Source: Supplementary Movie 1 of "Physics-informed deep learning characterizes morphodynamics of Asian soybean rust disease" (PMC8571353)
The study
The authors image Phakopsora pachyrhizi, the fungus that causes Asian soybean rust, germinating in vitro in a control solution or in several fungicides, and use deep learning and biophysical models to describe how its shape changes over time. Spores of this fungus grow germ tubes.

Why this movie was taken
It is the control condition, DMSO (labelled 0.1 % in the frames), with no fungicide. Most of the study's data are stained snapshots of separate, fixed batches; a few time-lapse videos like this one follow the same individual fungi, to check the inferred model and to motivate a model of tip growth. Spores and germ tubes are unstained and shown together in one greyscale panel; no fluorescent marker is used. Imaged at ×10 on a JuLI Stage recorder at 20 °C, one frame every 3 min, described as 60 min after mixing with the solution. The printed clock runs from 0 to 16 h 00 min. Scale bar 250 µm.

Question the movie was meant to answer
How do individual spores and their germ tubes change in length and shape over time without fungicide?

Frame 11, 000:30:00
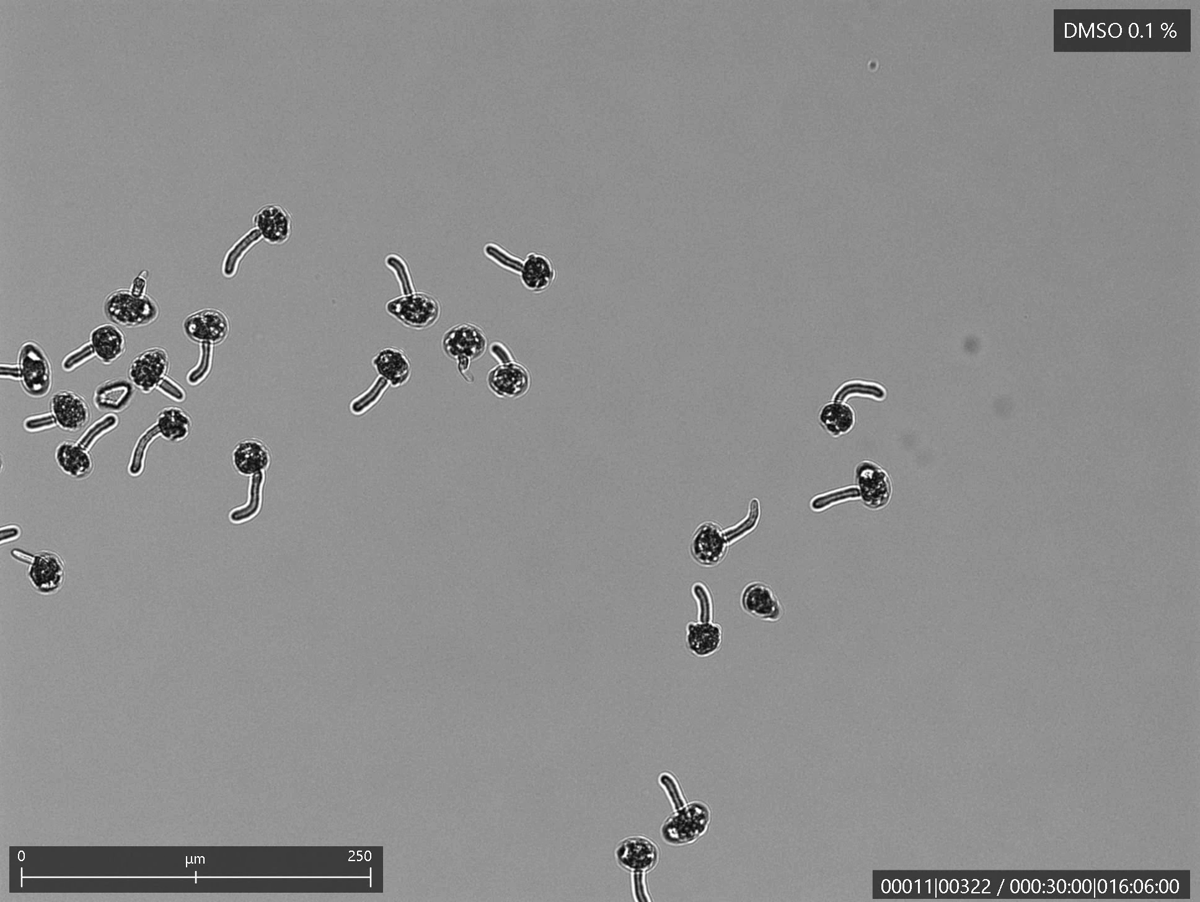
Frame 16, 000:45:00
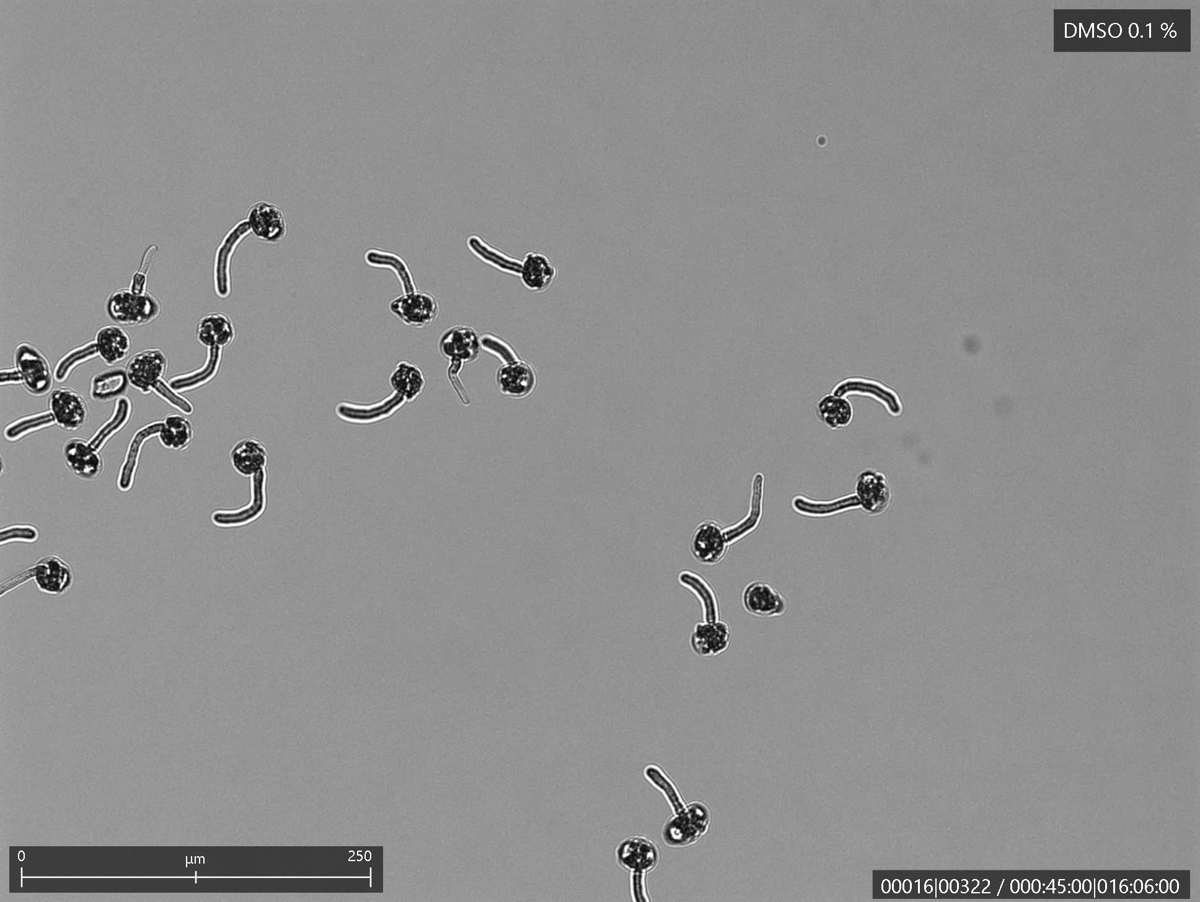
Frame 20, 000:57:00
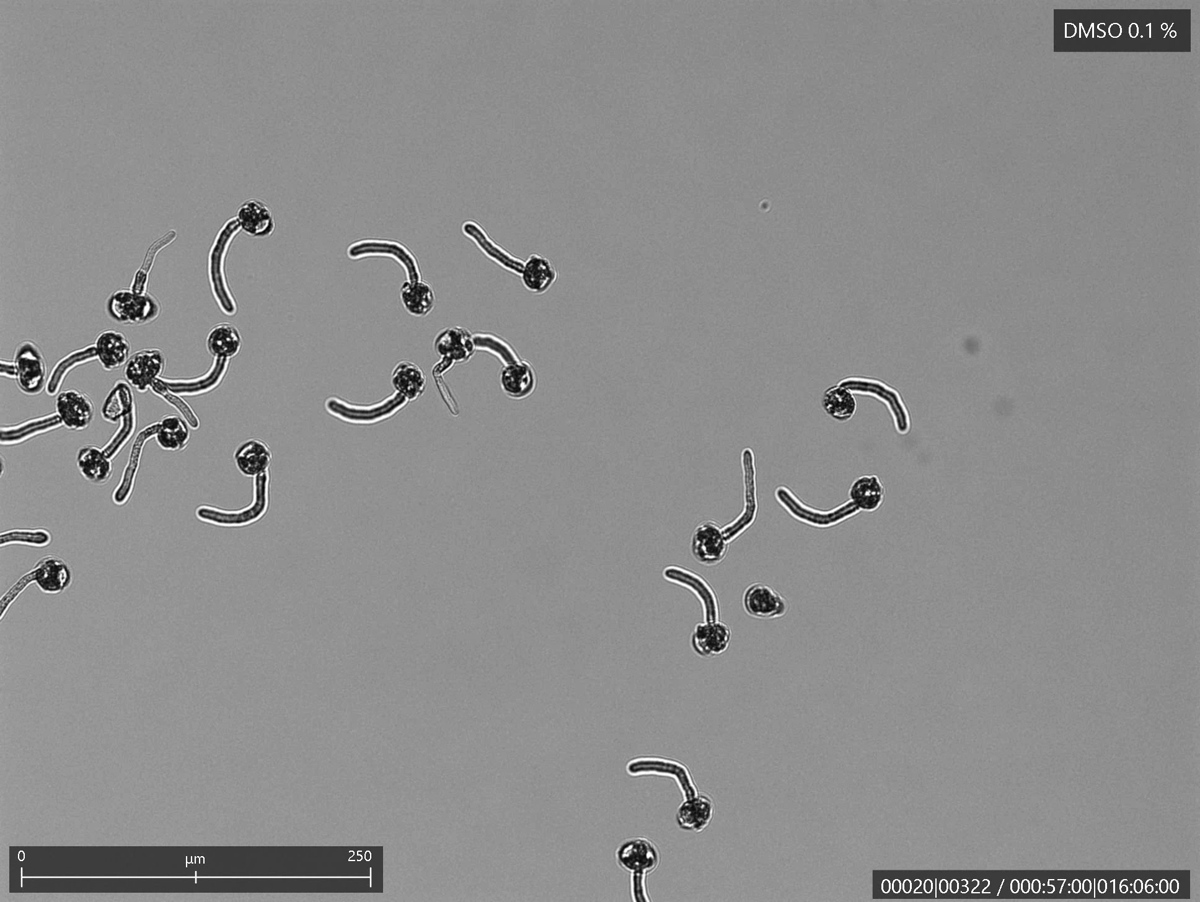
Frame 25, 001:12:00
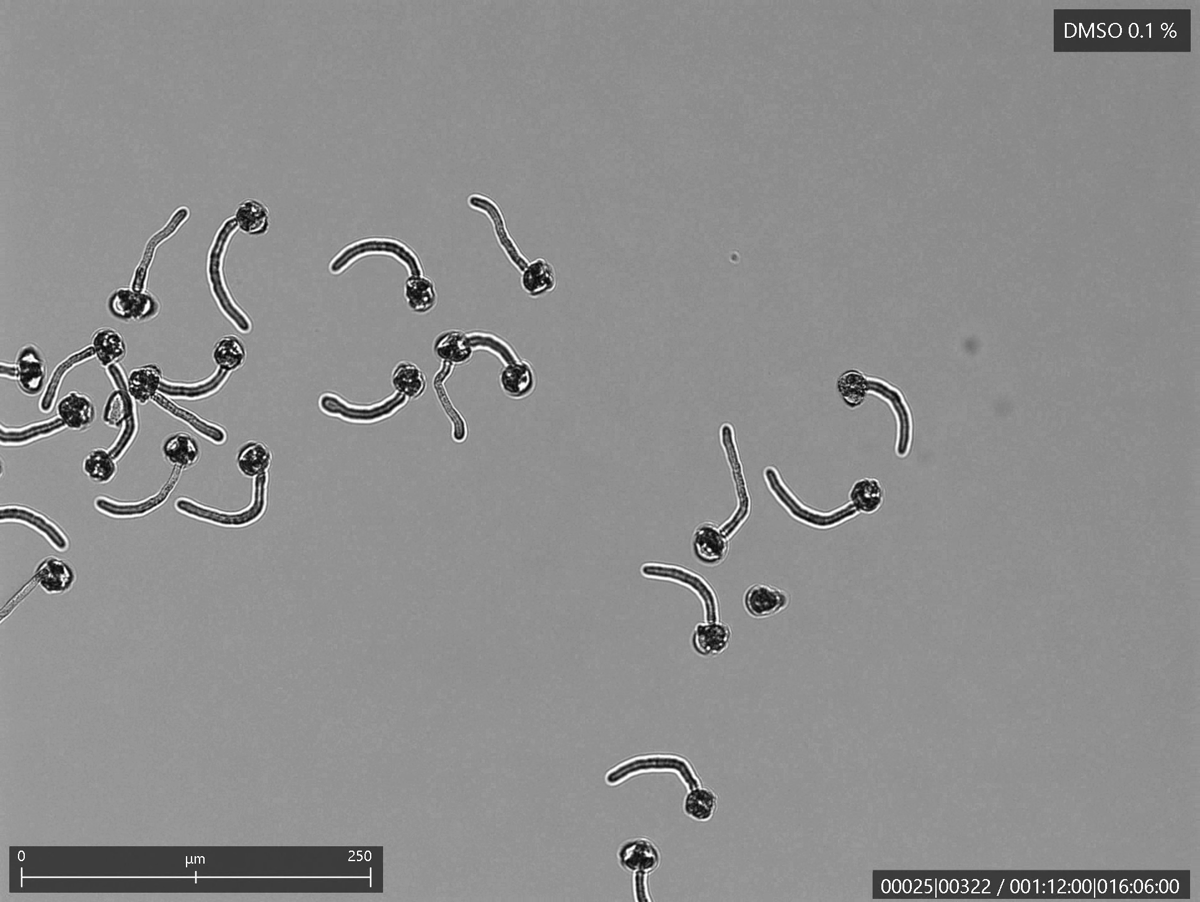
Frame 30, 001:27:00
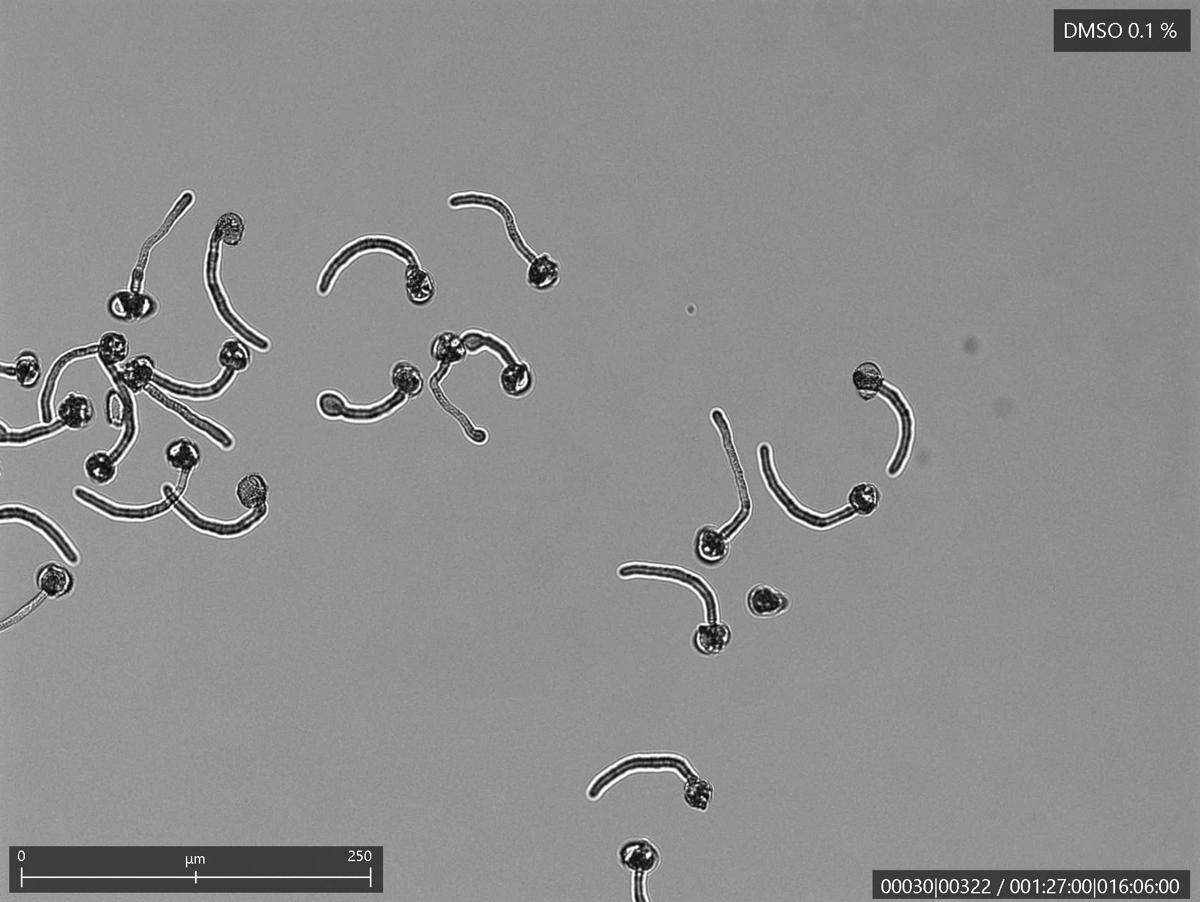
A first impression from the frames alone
One germ tube may have two forms: a narrow, pliable base and a broader, fixed distal part. Seen: in the last frames, long after growth ended, the upper crowded germling still has a thin, wavy base between its spore and the bend, while its distal part looks clearly broader. The straight tube and two lower tube bases also look narrower than neighbouring arcs. The thin stretches overlap with those that were pale and off focus while growing, and several lead to spores that swung or folded. The notes favoured tilt over thinning, but the difference persists after movement stops. Inference: length built off the surface may be narrower and unattached, while length built on the surface is wider or flattened and stuck. If so, constant-width tip growth is not the full description. Caveat: focal height alone can change apparent width in brightfield.

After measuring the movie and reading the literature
Thin tube bases are mostly not built thin
Soybean rust germ tubes look up to a quarter thinner near some spores, but in three tubes followed back in time the same stretch read thin while raised and wider once it lay down, so most of the difference comes and goes and is probably a matter of height in the microscope.

The thin bases are visible, but in 3 of 10 control tubes, not as a rule. In the last frames those bases read 7-8 µm between outer fringes against 9-9.7 µm further out, steadily for hours. The straight tube named by the first reader differs little, and two tubes are wider near the spore. The decisive test, a z-stack with a wall stain, cannot be run: the videos have a single focal plane.

The idea that length built off the surface is made narrow can be tested in time. I followed three tubes by distance from the spore. In all three, lengths that read thin and pale later read wider. In the loop tube, the stretch at 20-50 µm went from about 7.4 to 9.2 µm in 18 minutes. Its base was then as wide as its neighbouring arc to within about 1 µm, and became thin (7.2-8.0) only after the spore swung up and folded it. In tube F the far stretch went from 7.5-7.8 to 9.2-9.3, and in the wavy tube from 7.6-8.4 to 9.4-9.7. The wavy base widened briefly to 8.3-8.7 and returned to 7.4-7.9. One of three tubes measured in Movie 4 did the same. So most of the difference was not built in.

Why it changes is not shown. A wave-optics cylinder can produce the whole difference with about 15 µm of defocus, and thin bases differ in contrast from the arcs, so I favour focal height, at about 65 %. Reversible flattening on contact would give the same data. Loss of turgor could add to the late thinness, but growing, filled tubes also read thin.

Several measurements go against a pure focus account. A lower tube's base stays thin when dark (7.8 against 9.9). The wavy base stays 0.6-0.8 µm narrower at similar contrast, though half-widths agree. Tube F's pale-built length stays about 10 % narrower than its base (9.2-9.3 against 10.1-10.4). At overlapping late contrast two bases still read narrower. Two Movie 4 tubes did not follow the pattern. A real residual of about a tenth in some tubes is therefore possible.

What is plainly seen is mechanical: some bases swing and fold after growth. This needs no second tube form.

The source paper models length and curvature, binarises the videos, and reports no width in the text and figures opened. Searches found no prior report. The finding scores low: mostly a viewing effect, with a small untested remainder.

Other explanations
A. Length built off the surface is permanently narrow: about 10 %, and at most a residual of roughly 10 %. For: C base, F residual, A base residual, Movie 4 N base. Against: 3 of 3 followed tubes widened after landing; E base had full width before it lifted. B. Reversible flattening on contact: about 15 %. It fits the same reversals; A distal kept widening after it was dark (8.5 to 9.1 to 9.4-9.7, f40-f46, at nearly equal fringe strength). Untested. C. Emptying or loss of turgor narrows raised bases: about 10 %. Fits E and D late; fails to explain thin readings in growing, filled tubes (E f30, F f40). D. Noise or drift: rejected by stability over 8 h and an 81-frame mean.

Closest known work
PMC8571353 (opened; the only paper opened): same movies; reports length and curvature, and is silent on width, height and adhesion. What is left over is only a caution that apparent width in these videos changes as tubes land and lift. PMC12401661 and PMC13378466 (abstracts seen in searches, not opened): P. pachyrhizi and P. gossypii microscopy with other aims. Four searches found no paper on narrow and wide zones in one rust germ tube. That defocus alters apparent brightfield width is established knowledge.

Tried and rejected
First tracer locked onto the bright core of narrow bases; replaced. Fixed late waypoints at f75 and f100 were misplaced because tubes had moved; hand re-tracing gave the A base 7.4-8.5 over f64-f125, noisy, never reaching the distal value. The earlier F match by position overlapped only slightly and was replaced by arc length. Discarded: F where it meets its neighbour (f44, f50), F 40-60 µm at f36 (5.6-5.7, core lock), D distal f36, Movie 4 N mid f100 (12.0). Regression on contrast was too weak to correct widths.

